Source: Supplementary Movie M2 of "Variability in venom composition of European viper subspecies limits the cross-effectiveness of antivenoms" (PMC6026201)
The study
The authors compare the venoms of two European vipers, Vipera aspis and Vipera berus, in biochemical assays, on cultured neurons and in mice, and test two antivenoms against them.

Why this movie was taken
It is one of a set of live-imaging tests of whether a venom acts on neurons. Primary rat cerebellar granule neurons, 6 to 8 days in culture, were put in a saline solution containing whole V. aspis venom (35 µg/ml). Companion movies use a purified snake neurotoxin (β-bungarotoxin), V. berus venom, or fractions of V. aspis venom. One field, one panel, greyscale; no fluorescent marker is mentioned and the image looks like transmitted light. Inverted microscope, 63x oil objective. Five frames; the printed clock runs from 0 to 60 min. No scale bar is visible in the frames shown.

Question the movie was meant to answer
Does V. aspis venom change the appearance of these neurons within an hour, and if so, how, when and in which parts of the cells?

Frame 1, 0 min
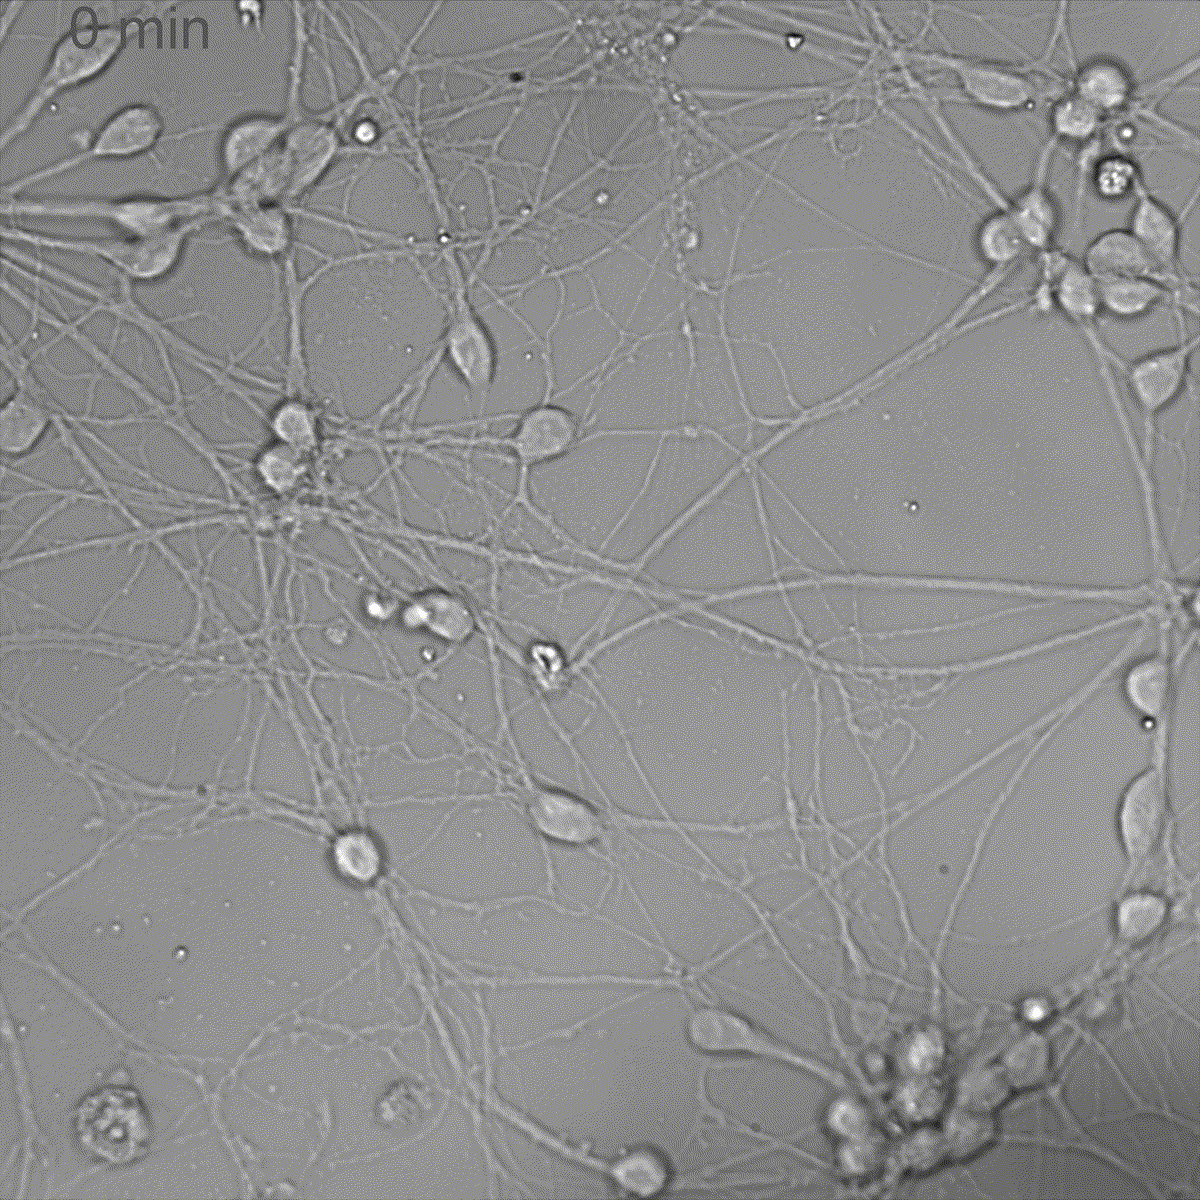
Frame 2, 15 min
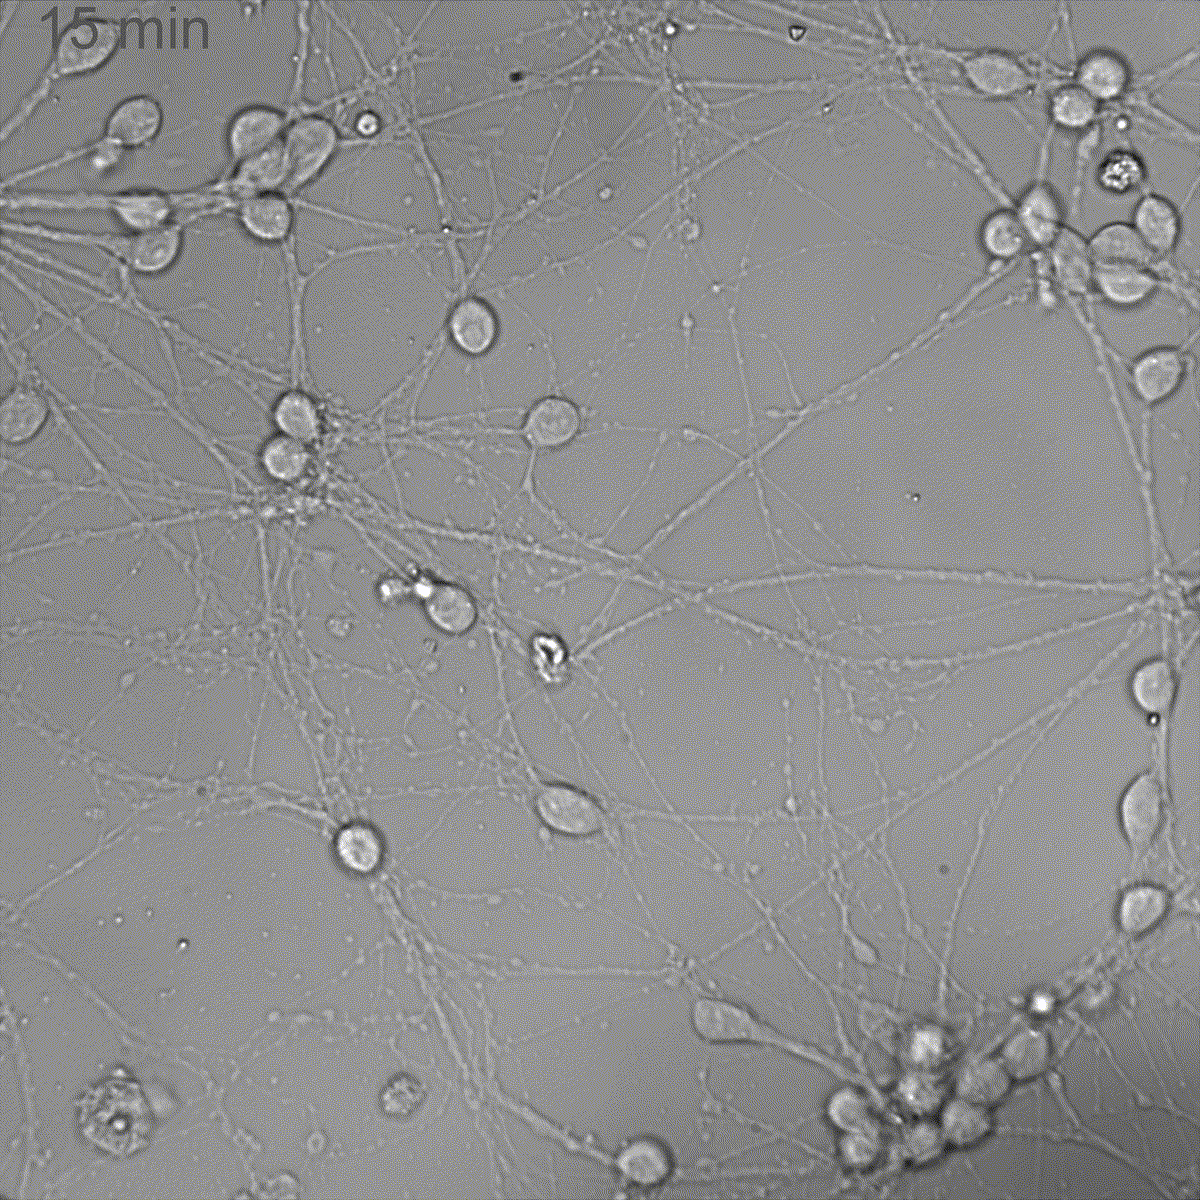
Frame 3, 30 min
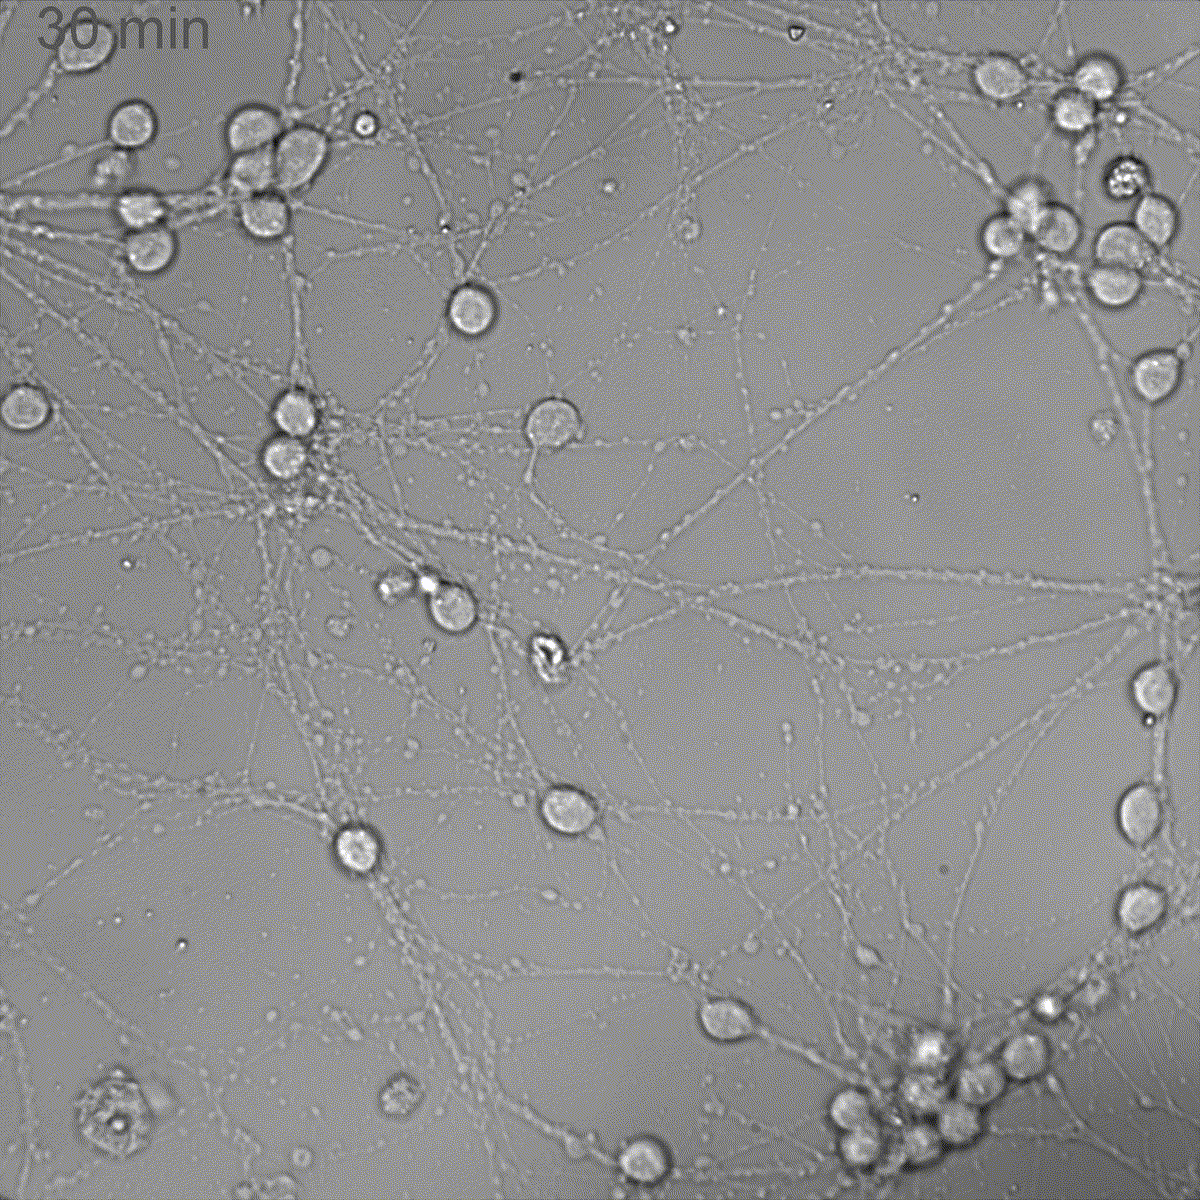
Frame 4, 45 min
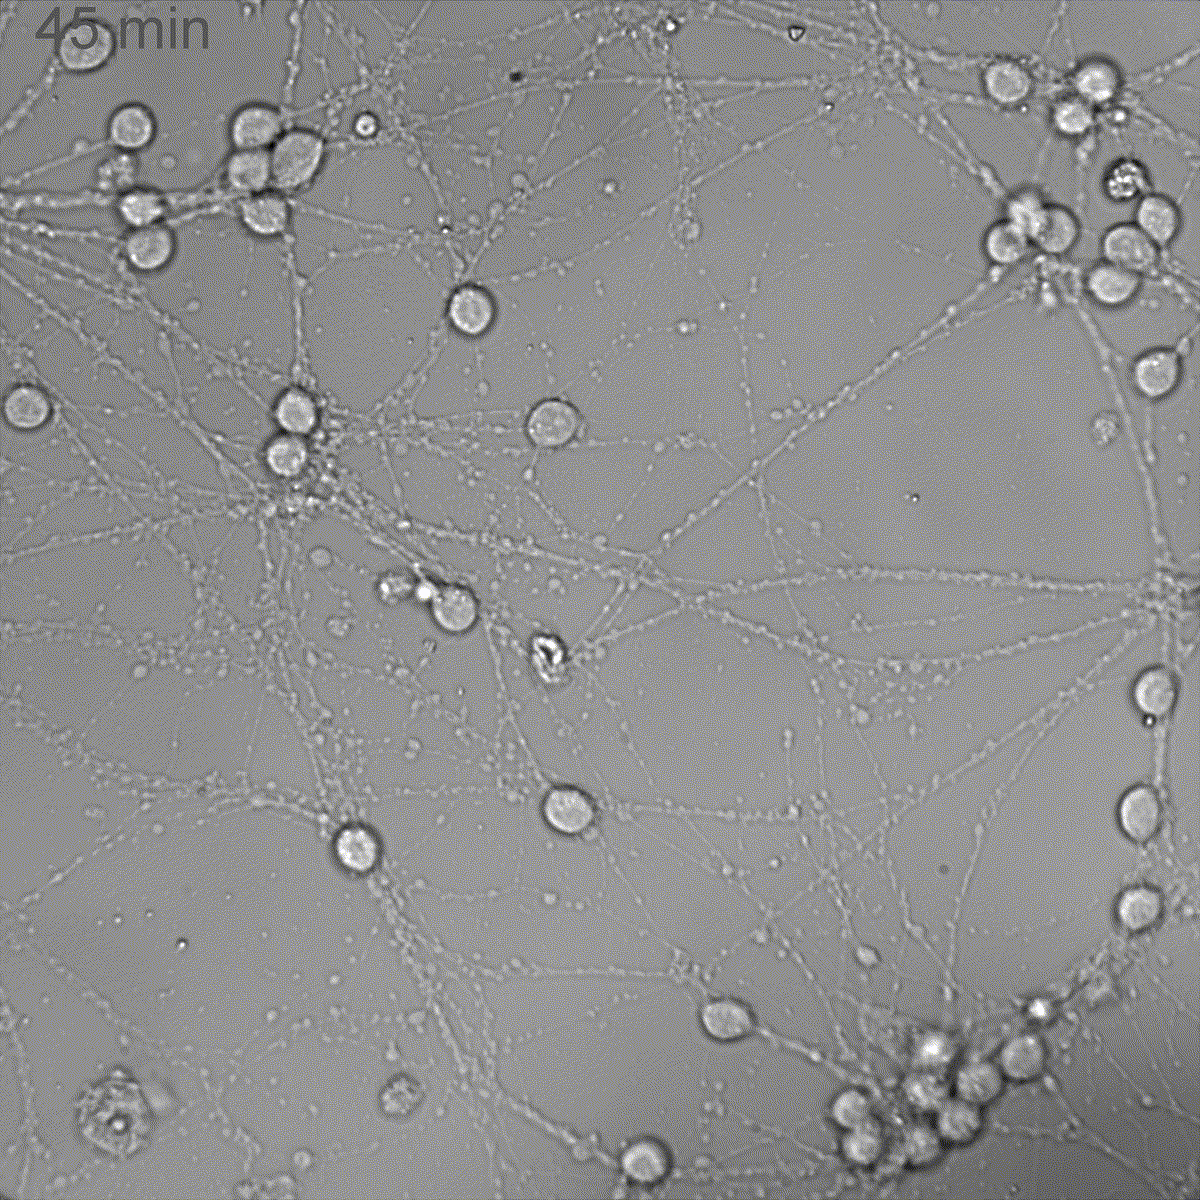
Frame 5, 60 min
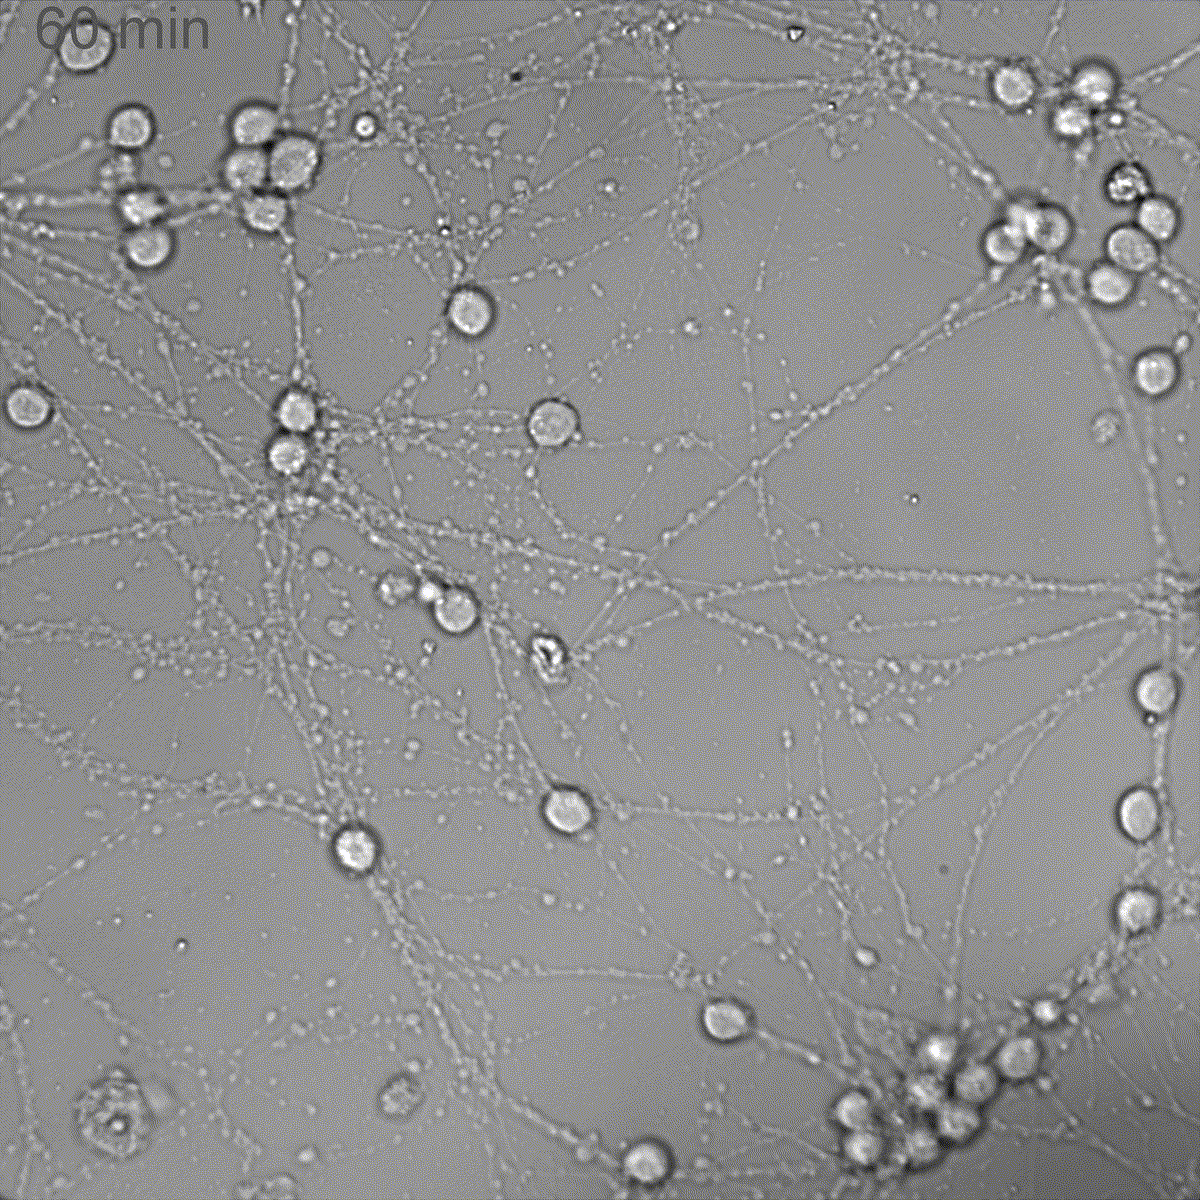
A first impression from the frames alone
Soma rounding looks like a second venom effect, separable from neurite beading. Seen: flat or tapered somata become compact, dark-rimmed discs without enlarging. The spindle-shaped neuron is already compact at 15 min, while its upper neurites can still be followed and the main cables are only knobbly. From the notes: mean axis ratio rises from 0.68 to 0.87 here, but hardly changes in sampled somata of the phospholipase A2 fraction field, where neurites do bead. Inference: whole venom may carry a second activity, perhaps a protease acting on soma-substrate adhesion, or simply a stronger dose. Starting shape differed between fields, which weakens the comparison.

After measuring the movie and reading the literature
Whole viper venom rounds neuron bodies within 30 minutes
In one filmed field, whole asp viper venom made 16 of 16 tapered neuron bodies rounder within an hour, far more than the venom's phospholipase fraction did, but the whole venom was given at a 140-fold higher protein dose, so the movies cannot show whether a second toxin is responsible.

What cannot be settled comes first: no movie has matched PLA2 activity, non-PLA2 fractions at whole-venom dose, inhibitors or a second whole-venom field. The rounding is seen; its cause is untested.

Cerebellar granule neurons in culture have small, often tapered bodies held between their processes. In whole V. aspis venom these become compact discs. An outline method that recovers synthetic ellipses to within 0.03 gives, for 17 somata in one field, a mean axis ratio of 0.69, 0.77, 0.85, 0.88, 0.89 over 0-60 min; 16 of 16 that began below 0.85 rise by more than 0.05. An ellipse fit agrees. The spindle cell goes from 0.59 to 0.81 in 15 min. The observation is confirmed.

The PLA2 fraction beads neurites but rounds somata weakly and late: 0.73 to 0.77 at 60 min, 0.80 at 90 min, with 5 of 17 cells rising by more than 0.05 at 60 min. By the outline tracer this exceeds V. berus venom (p=0.02); by the ellipse fit it does not reach significance (p=0.06). Beta-bungarotoxin beads, with 5 of 13 cells rising and no mean effect. V. berus venom (1 of 14) and the other V. aspis fractions (1 of 8) do not round. Among baseline-matched somata, 7 of 9 reach 0.85 in whole venom against 0 of 14 in the PLA2 fraction. The first reader's contrast holds. Footprint shrinkage occurs in every field and is not specific.

Does this reveal a second activity? Whole venom was at 35 ug/ml, each fraction bath at 0.25 ug/ml. The paper calls PLA2 the most abundant V. aspis component, so the whole-venom bath probably carried far more of it (inference). Neurite damage was stronger there: bead index 0.199 against 0.106 at 60 min. A soma losing its processes could relax to a disc (inference).

Two results resist this. At similar bead index, whole-venom somata have rounded (elongation left 0.76) while fraction and bungarotoxin somata have not (1.02-1.11). And in the fraction field ridge length halves by 90 min with little rounding. These support partial separability, though the index is crude and bundles differ between fields. V. berus venom at equal dose makes a generic viper protease less likely; the dilute remixed fractions are weak evidence.

Fig. 2B prints the rounded somata, but the passages, arrows and Fig. S1 concern bulges only. The nearest opened paper shows viper PLA2 swelling and killing epithelial cells (PMC4433929). I put stronger PLA2 poisoning at about 60%, a second activity at about 20%, a field difference at 17%.

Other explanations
1. A second venom activity, such as a protease or disintegrin acting on soma adhesion, alone or together with PLA2 (about 20%). For: in baseline-matched cells (start 0.60-0.80) 7 of 9 reach 0.85 at 60 min in whole venom against 0 of 14 in the PLA2 fraction, p=0.0002; shape and beading partly dissociate across movies. Against: V. berus venom at the same 35 ug/ml does not round (1 of 14 cells), although a Russian V. b. berus venom holds about 16% serine and 17% metalloproteinases (PMC6409582 abstract; other population). The remixed non-PLA2 fractions do not round (1 of 8), but at 0.25 ug/ml that is a weak test.
2. Field difference (about 17%): M2 looks sparser, with thinner neurites, so its somata may be freer to round. For: one field per condition. Against: the gap survives baseline matching; attachment to bundles was not matched.
3. Imaging or segmentation artefact (about 3%). Against: visible by eye; two calibrated measures agree for M2; control fields do not round. For: the first tracer did exaggerate roundness, and was dropped.
4. Osmotic swelling: against, the footprint falls. Height was not measured.

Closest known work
Nearest opened: PMC4433929 (passages). Vipoxin sPLA2 from V. ammodytes meridionalis changes the shape of epithelial cell lines and kills them within 30 min-2 h. Same: a viper PLA2 alone alters whole cells quickly. Differs: swelling, blebbing and bursting of non-neuronal cells. Left as new: a measured, one-field rounding of neuronal somata by whole V. aspis venom, larger than with its PLA2 fraction at the doses used.
PMC6026201 (source, opened, passages): same movies; reports beading, not soma shape.
PMC9008913 (opened, passages): background says beta-neurotoxic PLA2s raise calcium, depolarise mitochondria and harm cultured hippocampal and cerebellar granule neurons; own work is on astrocytes, no soma shape in the passages.
PMC9228470 (opened, passages): catalytically dead ammodytoxin enters PC12 cells without morphological change; no whole venom.
PMC9695613 (opened, passages): inhibits PLA2 or metalloproteinases within whole viper venom, the right design, but reads Vero cell metabolism.
PMC12298971 (opened, passages): viper metalloproteinases toxic to keratinocytes; read-out 24 h viability.
PMC6409582 (opened, passages; abstract): V. b. berus venom composition.
No paper found in these searches measures soma rounding with V. aspis venom; several older papers on these neurotoxins were not reachable, so absence is weak evidence.

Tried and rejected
First outline tracer: suggested that PLA2-fraction somata round almost completely (0.78 to 0.95) and that rounding tracks beading tightly (rho -0.96, printed again). Rejected: it read a synthetic 0.8 as 0.96, apparently because clipped gradients widen as the rim darkens. None of its ratios is used.
First ellipse-fit run returned nothing; a faster version was calibrated. It agrees for M2, but for M4 gives only a non-significant gain over V. berus (p=0.06) and other fractions (p=0.17).
Excluded: one M2 and one M3 soma under the clock or frame edge, two poorly outlined clustered somata in M5. Seeds were hand-picked and not blinded.
Local beading against per-cell rounding in M2 at 15 min: rho -0.26, p=0.30, n=17; no link found.
Bead index against elongation left over the three beading movies, calibrated: rho -0.85, driven by time and dose order, so not proof of one mechanism.
Ridge length is noisy: M2 goes 0.52, 0.50, 0.45, then 0.72 at 60 min, probably because beaded strands are traced again (inference); M4 falls to 0.52 at 90 min, when rounding is still weak (0.80), which speaks against neurite loss alone causing rounding.
M3 bead index rises slightly by 90 min (0.041 to 0.057).
Somata in one movie share a field, so p values describe cells, not cultures.

